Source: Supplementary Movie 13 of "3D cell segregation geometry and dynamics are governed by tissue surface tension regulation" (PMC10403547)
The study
The authors mix pairs of vertebrate cell types in suspension, film the 3D aggregates they form, and test how actomyosin contractility affects aggregation and the arrangement of the cell types.

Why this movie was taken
It is the control for an experiment in which ectoderm cells are made to express a constitutively active Rho kinase; here the ectoderm cells do not express it ("ectoderm-ctrl"). Zebrafish embryos were induced to become only ectoderm or only mesoderm, dissociated, and the cells mixed in equal amounts in a non-adherent agarose microwell. Red: ectoderm cells (nuclei, histone 2A-mCherry). Green: mesoderm cells (nuclei, histone 2B-EGFP). Left panel: 3D reconstruction from structured-illumination optical sections taken about 10 µm apart, drawn inside a box outline. Right panel: simultaneous epifluorescence image of the same aggregate, seen from below. One frame per 10 min; the printed clock runs from 0.8 h to 20.3 h (time after mixing). Scale bars 100 µm.

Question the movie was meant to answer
How do the positions of the two cell types within the aggregate, and the sizes of same-type clusters, change over time, if at all?

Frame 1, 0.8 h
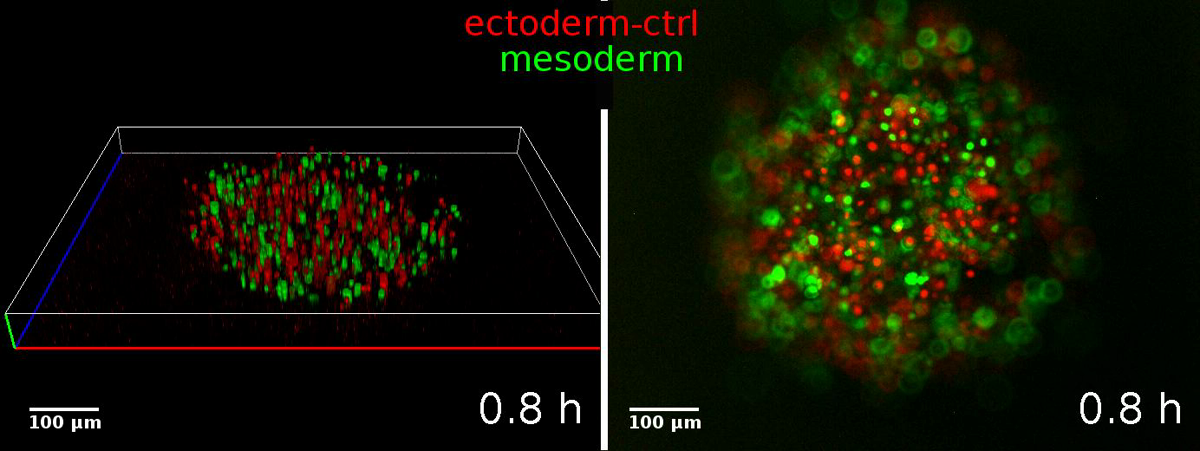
Ectoderm and mesoderm cells from dissociated zebrafish embryos have settled together in a non-adherent well, so they can cling only to each other. Histone labels mark their nuclei, H2A-mCherry for ectoderm and H2B-EGFP for mesoderm, so the movie follows cell positions while cadherins, actomyosin and cell outlines stay unseen. In such mixtures, cadherins hold neighbours together and the contractile cortex under each membrane sets surface tension and limits how far contacts expand. As cells jostle and exchange neighbours, differences in these tensions can drive sorting. In earlier zebrafish work, ectoderm had the higher surface tension in culture, and the measured tensions predict mesoderm surrounding ectoderm, the reverse of their layering in the embryo (PMC5450835). This control keeps the ectoderm's own contractility, giving a baseline for the active Rho kinase experiment.

At 0.8 h the population is still essentially unsorted. Seen from below, both types occur from the middle to the edge of a broad, loosely packed disc roughly 520 by 570 µm, with gaps between cells and a ragged margin. The reconstruction holds somewhat more ectoderm signal in the middle than at the rim, but the view from below shows almost no such bias, so it may reflect chance or how the cells settled. Same-type neighbours form only singles and small groups, probably chance encounters or incomplete dissociation. Mesoderm nuclei are conspicuous in the outer ring, but ectoderm lies there too and much of that ring is out of focus, so I would not call it an envelope yet.

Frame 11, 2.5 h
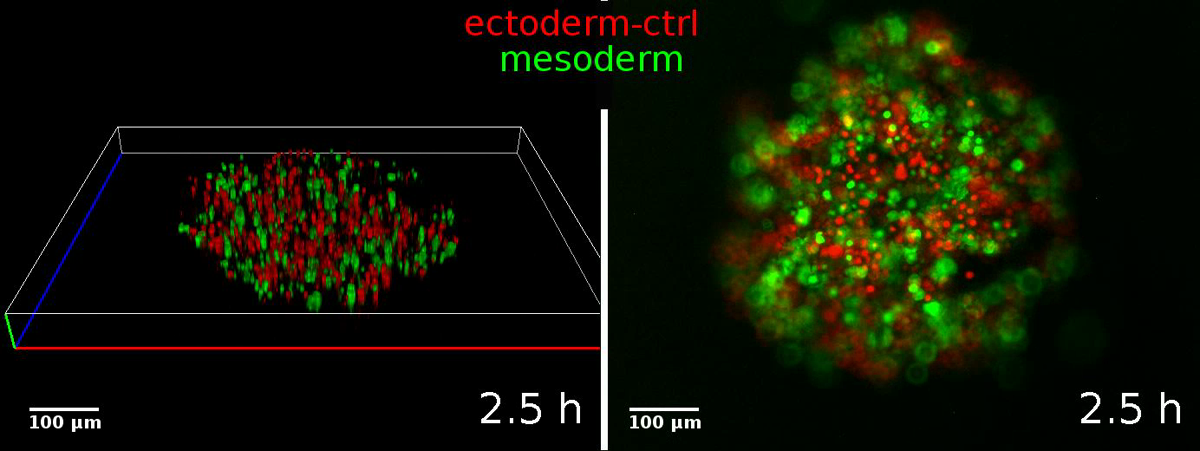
The cells are now adhering to their neighbours and pulling together locally, but the aggregate has not yet rounded up. Its footprint stays close to 530 by 540 µm, while many rim cells that stood apart as separate out-of-focus discs have merged into denser clumps. The margin has become more lobed, and a cleft persists on one side, becoming more sharply outlined. Probably new cadherin contacts are expanding as cortical actomyosin relaxes at the interfaces and stays tensed on free surfaces, as cadherin signalling is known to do (PMC3722483), drawing cells into clumps before tension can act across the whole disc.

Sorting has not visibly begun. Nuclei shift relative to one another between frames, so cells can still exchange neighbours, and small same-type patches are easy to pick out: mesoderm clumps near the rim, loose ectoderm groups further in. Their typical scale stays near 20 µm, however, no larger than at 0.8 h. Both types still reach the centre and edge, so there is neither a core nor an envelope. The patches could reflect preferential adhesion, chance meetings or daughter cells staying together; nuclear labels at this spacing cannot separate these.

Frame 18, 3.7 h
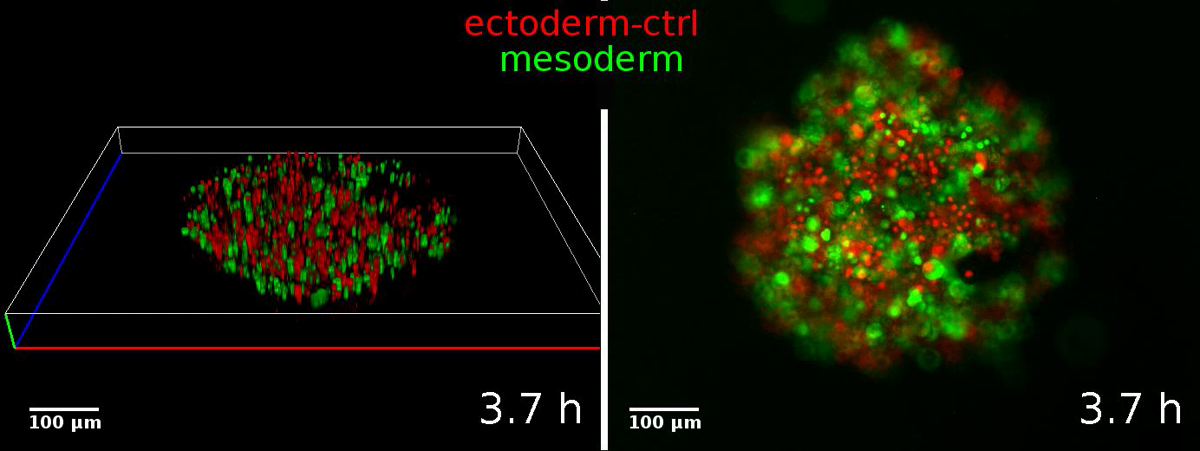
The cells are compacting into a more continuous tissue: gaps between nuclei in the middle have largely filled, and separate rim cells have blended into a smoother edge. Seen from below, the footprint shrinks slightly, to about 490 by 520 µm. The side cleft shortens gradually from its outer end but stays open, a lone ectoderm cell still inside. Probably expanding cadherin contacts and cortical tension on the free surface are pulling the edge inward, still too weakly to round up the aggregate.

Sorting has not followed yet. In the reconstruction, ectoderm looks more prominent in the interior and mesoderm along the margin, but this slight bias is about as strong as at 0.8 h, and from below both types remain from centre to rim. Same-type patches stay only a few cells wide. If higher ectoderm tension favours an inward position, it has not yet moved enough cells to show. Nuclei are clearer to pick out as the tissue fills in, but they hardly change size, so the frames give no sign of a burst of divisions that would supply sister groups.

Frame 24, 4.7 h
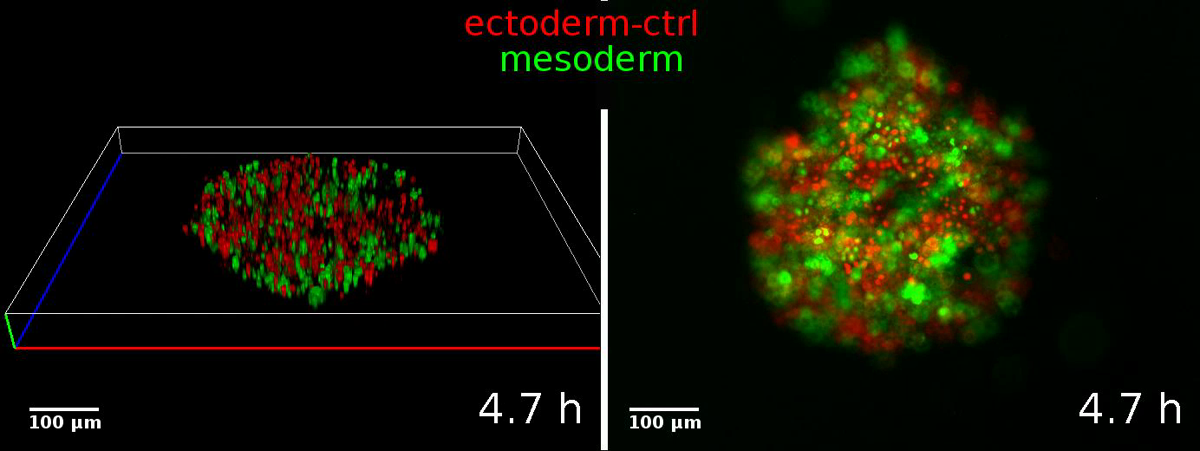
The aggregate is closing up as one body: its footprint narrows by about a tenth across, from roughly 490 to 450 µm, but only slightly along the other axis. The side cleft fills step by step, leaving a small dark remnant by 4.7 h. The lone ectoderm cell barely moves while surrounding tissue closes around it, so the cleft walls seem to be doing the moving. Probably cells on facing walls form new contacts that expand while tension along the free edge draws the gap shut. The pointed lobe persists, so tissue flow is still too slow to round the whole outline.

Sorting lags behind compaction. Ectoderm nuclei form loose bands several cells long, alternating with mesoderm clumps and a blurred mesoderm streak near the middle, but the typical patch scale is still about 20 µm, so these domains are not coarsening. Seen from below, ectoderm's share of the signal becomes nearly equal at the edge and in the middle, so the two types are as evenly intermixed as at any time so far.

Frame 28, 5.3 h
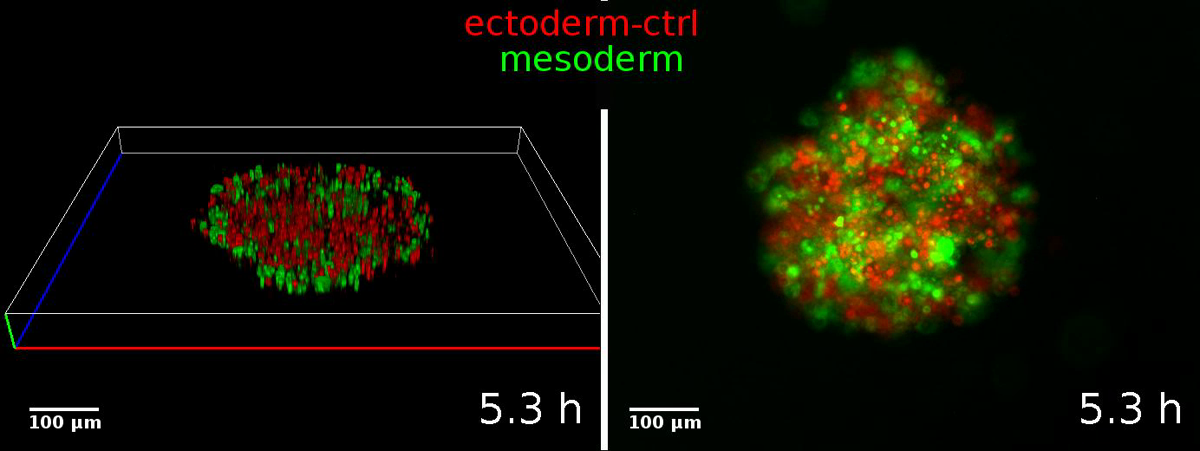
The aggregate is now pulling in along its long axis, the one that lagged before: the pointed lobe shortens and blunts over several frames, taking that axis from about 490 to 420 µm, while the width shrinks only slightly. Tension along the free surface is probably drawing protruding cells back into the body, so rounding is under way. The cleft remnant does not close, and the lone ectoderm cell is still beside it.

A modest inward ectoderm bias shows in the reconstruction, where ectoderm fills more of the interior from about 5.0 h while mesoderm lines much of the margin. From below there is no such bias: ectoderm's share of the signal is practically the same at the edge and in the middle. The reconstruction fits the direction expected from higher ectoderm tension, but the disagreement means the bias should be held loosely. Mesoderm patches remain inside, and ectoderm still reaches the rim in both views.

Clusters are not simply growing. The bright mesoderm clump beside the cleft becomes rounder and more compact, while another nearby loosens into separate cells, so neighbour exchange can probably break up same-type groups as well as build them.

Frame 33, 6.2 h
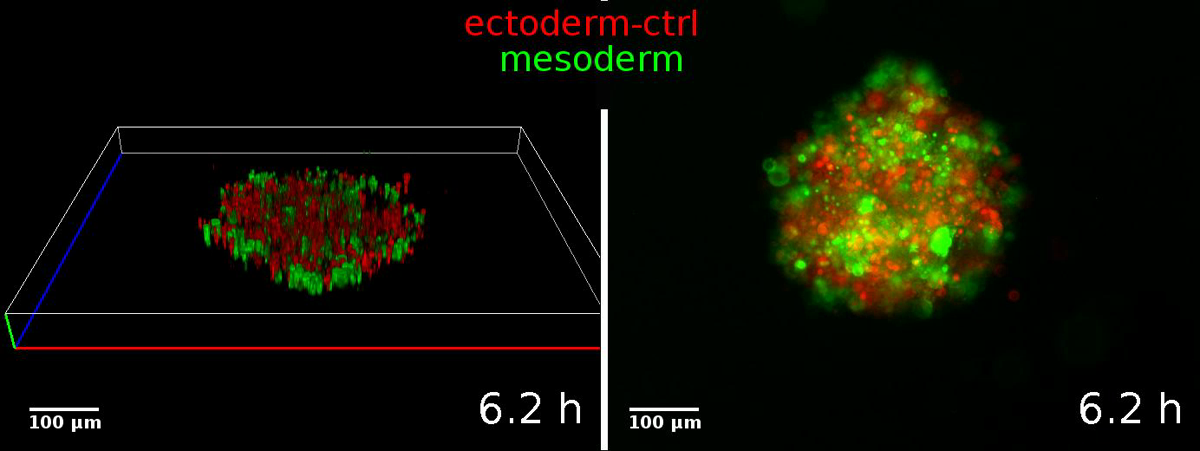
The aggregate is now contracting almost evenly: both axes shorten by about a tenth, to roughly 380 µm, and the shoulders beside the lobe fill in, leaving a smoother, roughly five-sided outline. The lobe broadens into the body rather than pinching off, and the side cleft becomes shallow and hard to see. Surface tension and growing cell contacts are probably acting together here; packing upward into a thicker mass could also shrink the footprint. A few rim cells remain outside the retreating edge, including an ectoderm cell by the lower margin, so not every cell is firmly held.

Sorting barely advances. In the reconstruction, marginal mesoderm gathers into longer, thicker patches, particularly along the near edge, around an ectoderm-rich interior, but ectoderm's share of that interior does not rise further. From below, the edge has only just begun to lose ectoderm signal, and patches stay about 20 µm in scale. A second compact mesoderm clump does build over several frames from a small bright spot, perhaps by merging, though cells moving into focus could contribute. Interior mesoderm persists, and ectoderm still holds stretches of rim, so the envelope remains broken.

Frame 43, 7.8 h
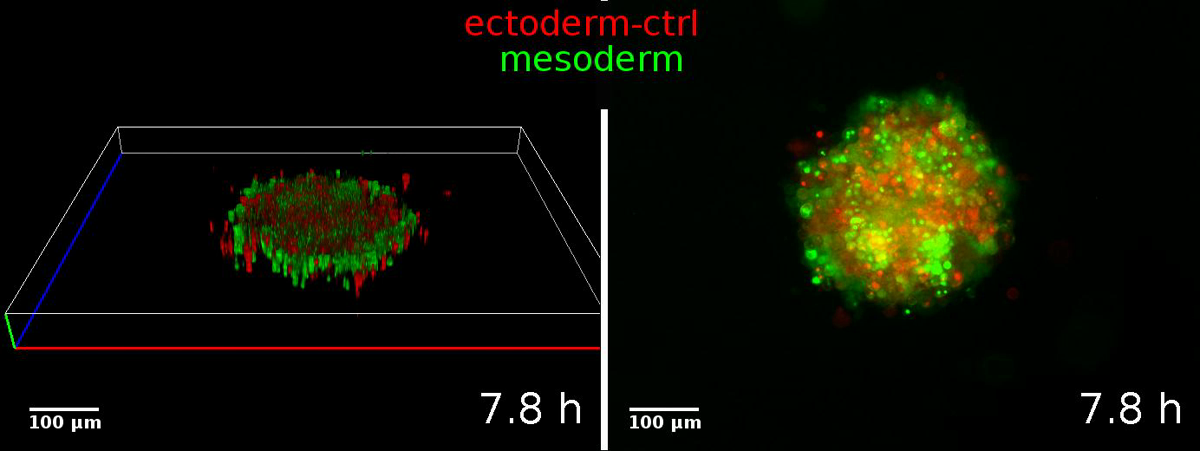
The aggregate has nearly finished rounding its outline. The lobe, still distinct at 7.0 h, sinks into the body over the next 0.8 h, and the footprint shrinks from about 380 to 335 µm. Tissue-scale surface tension is probably now strong enough to overcome the remaining bulge; greater overlap of the two nuclear signals in the middle suggests cells are also stacking more thickly.

Sorting now starts at the rim. From below, the outermost zone shifts toward mesoderm from about 6.5 h, its ectoderm share falling by nearly a fifth, while the middle stays mixed. In the reconstruction, mesoderm joins into a longer band around the margin, though single ectoderm cells still stand in and outside it. Mesoderm signal also spreads across the top from 6.7 h, lowering ectoderm's share of the interior seen there from about 0.70 to 0.52. This could be mesoderm beginning to spread over the ectoderm, as expected if ectoderm has the higher tension, or simply mixing.

Mesoderm clusters remain unstable: the newer compact clump breaks into scattered spots, while the larger one stretches into an irregular patch. A few ectoderm cells lie outside the edge, poorly held. Rim mesoderm cells containing several bright specks may be dying, their chromatin fragmented.

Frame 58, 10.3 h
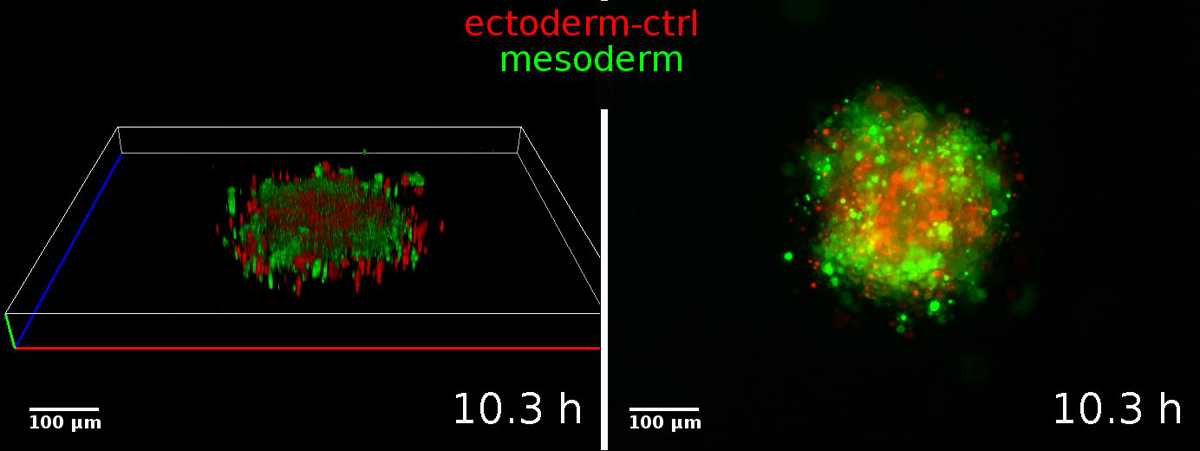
The two cell types are now sorting more clearly: ectoderm gathers into a central domain while mesoderm collects around it. From below, ectoderm's share of the middle climbs steadily rather than suddenly, and a broad ectoderm-rich patch is easy to see by about 9 h and remains to 10.3 h. Same-type patches also begin to enlarge, their typical scale rising from about 20 to 30 µm. The steady climb, together with falling ectoderm at the edge, favours real rearrangement over a focus change. The reconstruction supports it only weakly: mesoderm signal still covers much of the top, and a smaller ectoderm patch emerges within it by 10.3 h. Higher ectoderm tension probably favours this order.

The large mesoderm clump stretches toward the nearby margin, leaves a small remnant inside, and by 10.3 h has spread into a band along the edge. Mesoderm clusters can therefore feed the outer layer rather than simply break up.

Compaction has stalled. The outline is roundest at 8 to 9 h, near 315 µm across, then lengthens along one axis as its rim roughens. Loose cells and bright specks of both types accumulate outside, probably poorly held or dying cells, and rim ectoderm keeps the envelope incomplete.

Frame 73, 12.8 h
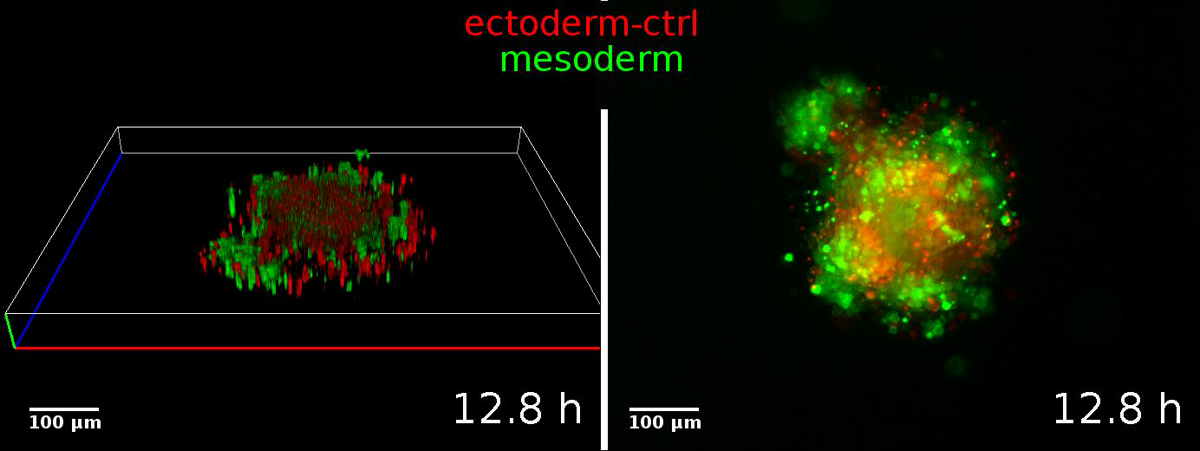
The mesoderm is now segregating into cohesive clumps around the ectoderm rather than spreading into an even envelope. From about 10.8 h one rim region bulges outward. Mesoderm comes to dominate it, a neck is clear by 12.0 h, and by 12.8 h the lobe is about 100 µm across and still attached to the main mass, with some ectoderm cells at its base. Rounding has therefore reversed locally. The lobe could form if mesoderm cells hold each other better than they hold ectoderm, or by active migration or tissue extension; nuclear labels cannot distinguish these.

Sorting advances in the main body. In the reconstruction, its interior becomes more uniformly ectodermal as mesoderm gathers at separate sites along the rim. The marginal band noted at 10.3 h breaks into clumps, so it was not a stable step toward an envelope. A small mesoderm cluster remains trapped within the ectoderm, stretching into a string. From below, a blurred mixed zone also appears at the centre, perhaps tissue out of focus, so I would not call the core pure.

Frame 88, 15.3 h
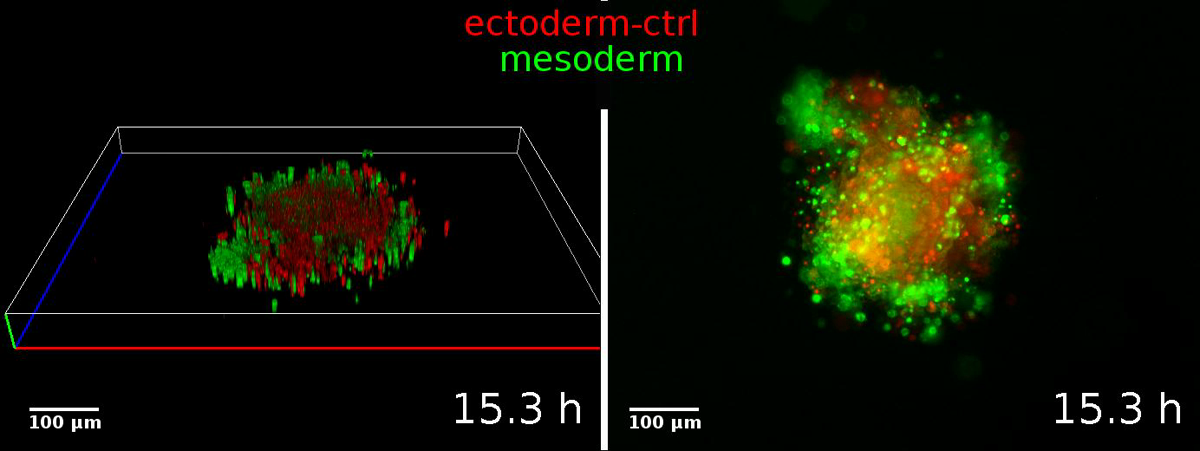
The two cell types are separating into larger adjoining domains while the aggregate keeps its overall size. The lobe neither detaches nor sinks back into the body. From 13.2 h ectoderm builds up at its base, and by 15.3 h a broad ectoderm patch lies beside the mesoderm cap, filling much of the neck. My mesoderm-dominated lobe has therefore become a two-part structure, with its ectoderm reaching the free edge. Ectoderm may be flowing out from the main body or gathering from cells already there. The mesoderm cap blurs between about 13.7 and 14.5 h and then sharpens, so it may tilt or shift in depth.

On the opposite shoulder, an ectoderm-rich patch becomes clear by 13.7 h, and mesoderm outside it consolidates into a thicker marginal band by 15.3 h. The reconstruction likewise shows an ectodermal interior with more mesoderm along the rim. This fits tension-driven sorting, but exposed ectoderm still interrupts the envelope. The trapped mesoderm string breaks into a few spots without escaping, and the mixed central blur persists, so sorting remains incomplete.

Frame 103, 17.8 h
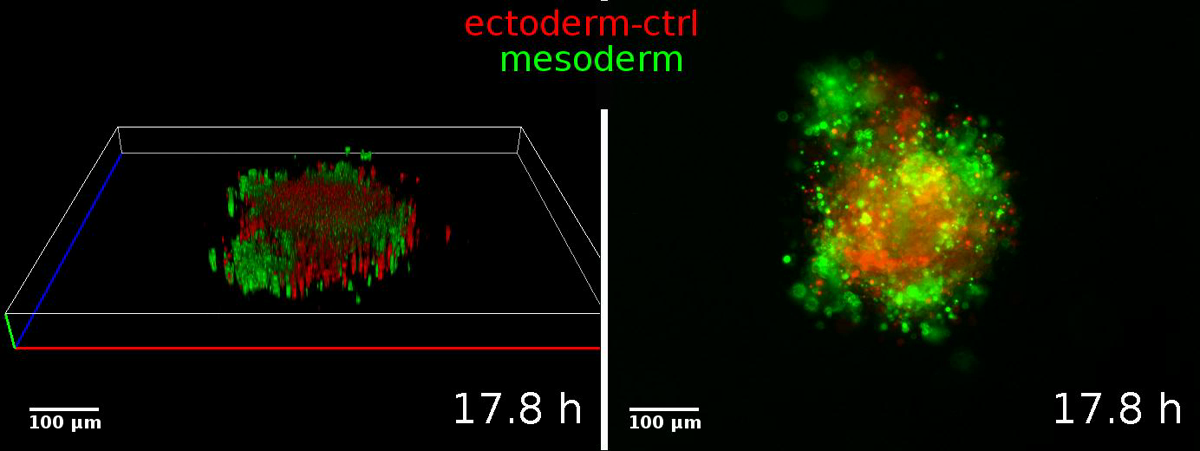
Sorting slows, and cells mainly rearrange within domains already formed: mesoderm is increasingly held in clumps along the rim, but the ectoderm core as a whole does not become purer. From below, the mixed patch beside the lower margin loses mesoderm signal gradually from about 16.2 h, and by 17.8 h it is an ectoderm-rich band roughly 100 µm long, with mesoderm outside it. On the opposite shoulder, marginal mesoderm gathers into a broader domain, while the exposed ectoderm next to it recedes. Neighbour exchange driven by higher ectoderm tension could explain both, although a slow tilt or overturning of the mass could also change which cells face the objective.

A compact, mesoderm-rich patch brightens within the core near that shoulder, mostly after 17.0 h, and over the same time ectoderm's share of the reconstructed interior falls from about 0.75 at 16.3 h to 0.64. The patch may be trapped mesoderm clustering or mesoderm overlapping ectoderm in depth. The lobe persists, its ectodermal neck narrower and still exposed. In the reconstruction, its mesoderm forms a larger clump flush with the main body. Mesoderm therefore still flanks the ectoderm as separate domains rather than enclosing it.

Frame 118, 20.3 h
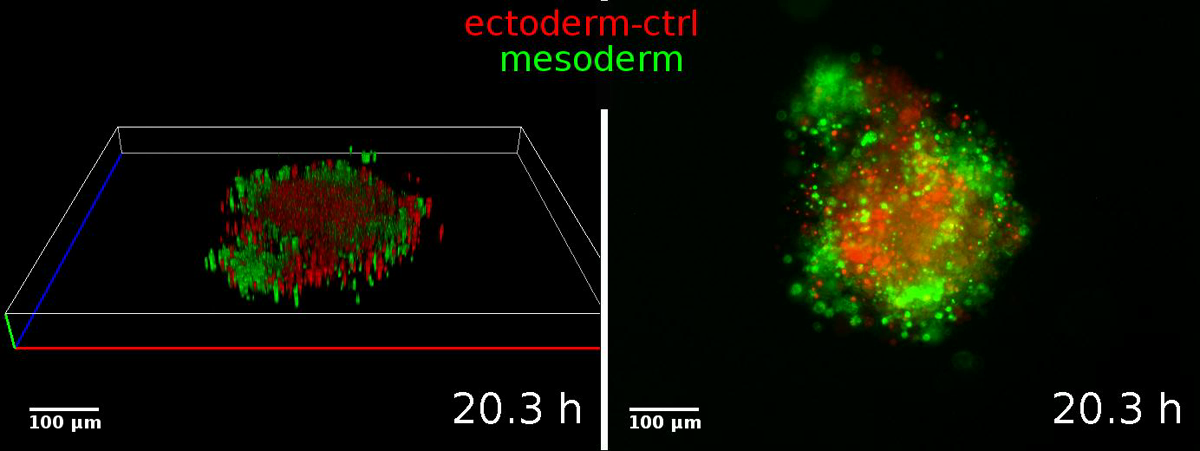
The ectoderm core is losing its mesoderm inclusions while the marginal mesoderm tightens into discrete clumps, so sorting continues without enclosure. The mesoderm-rich patch near the shoulder, which I thought might be trapped cells clustering, loosens by 18.7 h into a thin, broken string. Ectoderm signal then strengthens there, becoming clear by 19.8 h. Those mesoderm cells may have joined the adjacent rim domain, dispersed or moved out of focus. The ectoderm band by the lower margin shortens toward one end into a rounder patch, and the mesoderm clump outside it becomes denser and brighter, as expected if each type minimises contact with the other.

The lobe's mesoderm cap also looks more compact by 20.3 h, but its ectodermal neck stays exposed. A small bulge containing both types appears on the flank by 19.2 h and remains, so the outline still is not round. In the reconstruction, mesoderm borders much of an ectodermal interior, but ectoderm interrupts it. Over 20 h, these control cells therefore progress from a mixture to a mainly ectodermal core flanked by mesoderm, incompletely sorted.

